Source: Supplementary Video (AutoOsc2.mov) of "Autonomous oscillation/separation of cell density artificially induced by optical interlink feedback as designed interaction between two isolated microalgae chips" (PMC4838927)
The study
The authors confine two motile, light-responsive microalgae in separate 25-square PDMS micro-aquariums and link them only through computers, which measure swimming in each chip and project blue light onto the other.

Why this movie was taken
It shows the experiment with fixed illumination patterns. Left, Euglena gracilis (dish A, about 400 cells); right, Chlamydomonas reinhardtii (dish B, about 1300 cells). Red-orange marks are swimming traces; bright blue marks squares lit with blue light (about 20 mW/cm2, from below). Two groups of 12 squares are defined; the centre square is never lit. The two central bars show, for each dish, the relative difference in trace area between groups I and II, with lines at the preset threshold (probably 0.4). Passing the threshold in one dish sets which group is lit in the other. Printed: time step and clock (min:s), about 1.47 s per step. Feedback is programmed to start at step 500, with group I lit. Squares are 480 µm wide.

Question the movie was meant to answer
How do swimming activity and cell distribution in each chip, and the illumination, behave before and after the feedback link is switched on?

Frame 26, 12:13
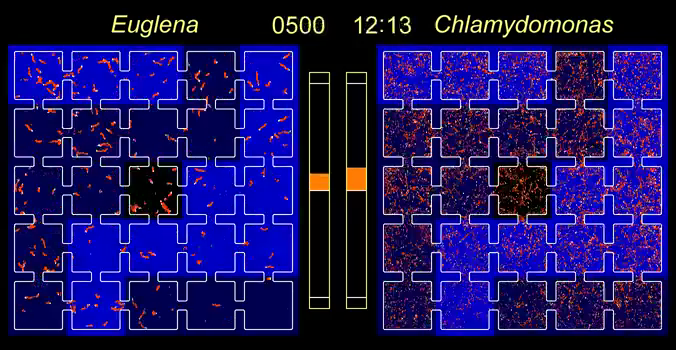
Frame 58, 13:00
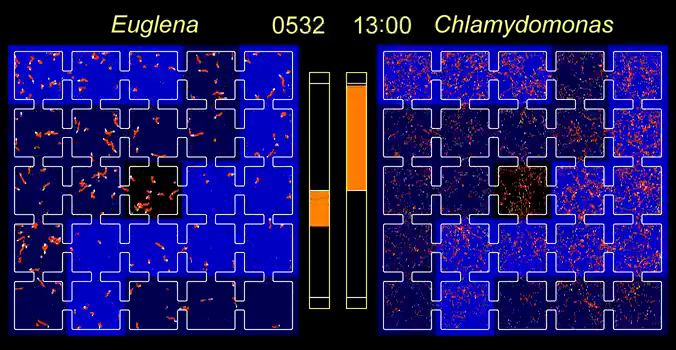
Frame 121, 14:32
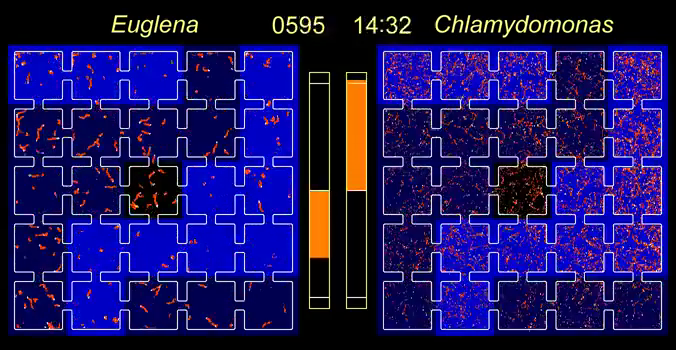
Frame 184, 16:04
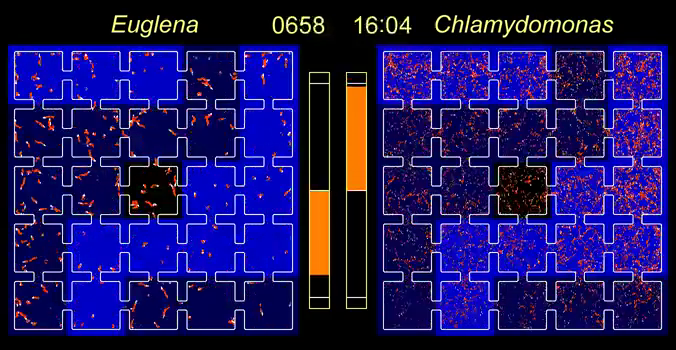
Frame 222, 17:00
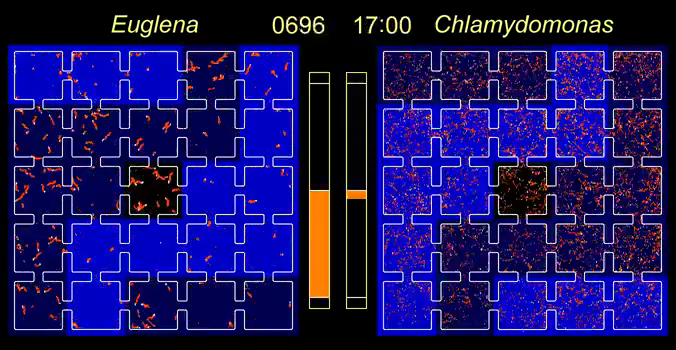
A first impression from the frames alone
Dark Chlamydomonas squares stay below their pre-feedback activity for the rest of the movie. Seen: before feedback, swimming is dense everywhere with no bright light (11:36-12:11). After first illumination, squares left dark for minutes stay much quieter than that in both patterns, while lit squares return to or exceed the earlier level. Inference: light does not simply add activity to a quiet baseline. The first exposure seems to reset the dark baseline downward, and current light restores swimming. Light-on/light-off contrast, loss of cells to lit squares, or a real change in the dim background between phases could also explain it.

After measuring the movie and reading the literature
Switching on patterned light quiets unlit algae too
In one movie, when blue light was first projected onto half of the chambers, swimming traces of the green alga Chlamydomonas fell within about 15 seconds in all 25 chambers, including one that is never lit; only the lit ones recovered fully, and unlit ones stayed at about 40-50% of their earlier level on average.

What cannot be settled comes first: no stray-light reading, resting-cell count, raw video or repeat exists, so the cause is untested. The observation itself holds, for one onset in one movie.

Before feedback, Chlamydomonas traces are dense and stable. Group I squares turn blue at frame 26. By frames 38-43, trace area is below half its earlier level in 25 of 25 squares: 12 lit, 12 dark and the centre, which is never lit. A placebo split before the switch gives 0 of 25 below 0.8. Lit squares then recover, to 90% by frame 55 and fully by frame 59-80 depending on the mask. Dark squares stay below 0.8 in 12 of 12 in each of three phases, averaging 0.51, 0.48 and 0.40. The level is not fixed: dark group I rises from 0.37 to 0.55 during phase 2. Lit squares return to their earlier level, but only 6, 10 and 9 of 12 exceed it.

Cells did not mainly leave: lit and dark squares fell together, and 12 of 12 relit group II squares passed their initial level. Slow settling does not fit a flat record that breaks at the switch. Euglena shows no matching fall.

The reader's inference is half right. Light does not simply add swimming to a quiet baseline; the baseline fell. A lasting reset by first exposure is doubtful: the never directly lit centre fell too, and Fig. 1 after feedback shows a steady ratio with no more noise than before, while quiet squares here would roughly double it. That comparison is by eye and indirect.

I favour an inhibition present while a pattern is projected, perhaps scattered blue light, at about 45%. Observation light on this type of set-up is red, and C. reinhardtii adheres under blue and not red. Against it: time to fall was unrelated to distance from lit squares, dark squares with more lit neighbours tended to be more active, and the phase-2 drift upward is unexplained. A changed background field or camera detection remain serious rivals.

The paper does not report the fall. It says traces in unlit squares are 'largely unchanged', and its only plot of this experiment over time is a ratio, where a small unremarked dip appears at 12.2 min. Figs 3 and 6 add nothing on activity level. The nearest opened paper, PMC8633776, shares the red/blue switch but not arrest in unlit compartments or recovery only under direct light.

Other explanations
1. Real background light changed at step 500 (uniform dim field before feedback, or projector black level), about 22%. For: all squares fell together; Fig. 1 codes pre- and post-feedback illumination as 0.4. Against: Methods say feedback illumination was suspended; 0.4 is probably a neutral plotting code; lit squares, given more light, should not collapse. The drawn dark blue is unchanged in the Euglena dish but is not measured light.
2. Camera gain or trace-detection change, about 15%. For: 25 of 25 squares; traces come from differencing and thresholding. Against: gradual over about 10 steps; Euglena shows no fall; lit squares recover slowly.
3. Lasting reset by first exposure (the reader's idea), about 10%. For: dark squares still low at the end. Against: the never directly lit centre falls; phase-2 partial recovery; Fig. 1 after feedback.
4. Ordinary settling to rest in confinement, about 5%. Against: 25 stable steps, then a break at the switch.
5. Emptying as main cause, about 3%. Against: lit squares fell simultaneously; full relighting. It may contribute later.

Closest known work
Nearest opened: PMC8633776 (passages). Same: C. reinhardtii kept swimming under red light, short wavelengths avoided because cells adhere. Different: no patterned light, no arrest in unlit compartments, no recovery under strong blue.
PMC7759384 (passages): adhesion force higher under blue than red in single cells; cites Kreis et al. 2018 Nat Phys, the primary source, which I did not open.
PMC12021028 (passages): restates blue adhesion, red detachment.
PMC5325543 (passages): same laboratory and projector, Euglena only; states the red observation light.
Left as new, if not technical: arrest in unlit squares when light is patterned elsewhere, and full recovery only under direct light.

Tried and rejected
Strict-mask fold changes (about 4-fold) rejected as headline numbers. False specks as the cause of high pre-feedback activity: none in walls, low frame-to-frame persistence. Distance-dependent fall: none. Lit squares falling earlier than dark: not upheld with fixed thresholds, p 0.07-0.75. 'Lit squares exceed baseline' as a general claim: only 6, 10 and 9 of 12. Fig. 1 could not be digitised. With the strict mask 6 of 25 squares fall by less than 3 of their own sd, because those are sparse or noisy; with the looser mask none.

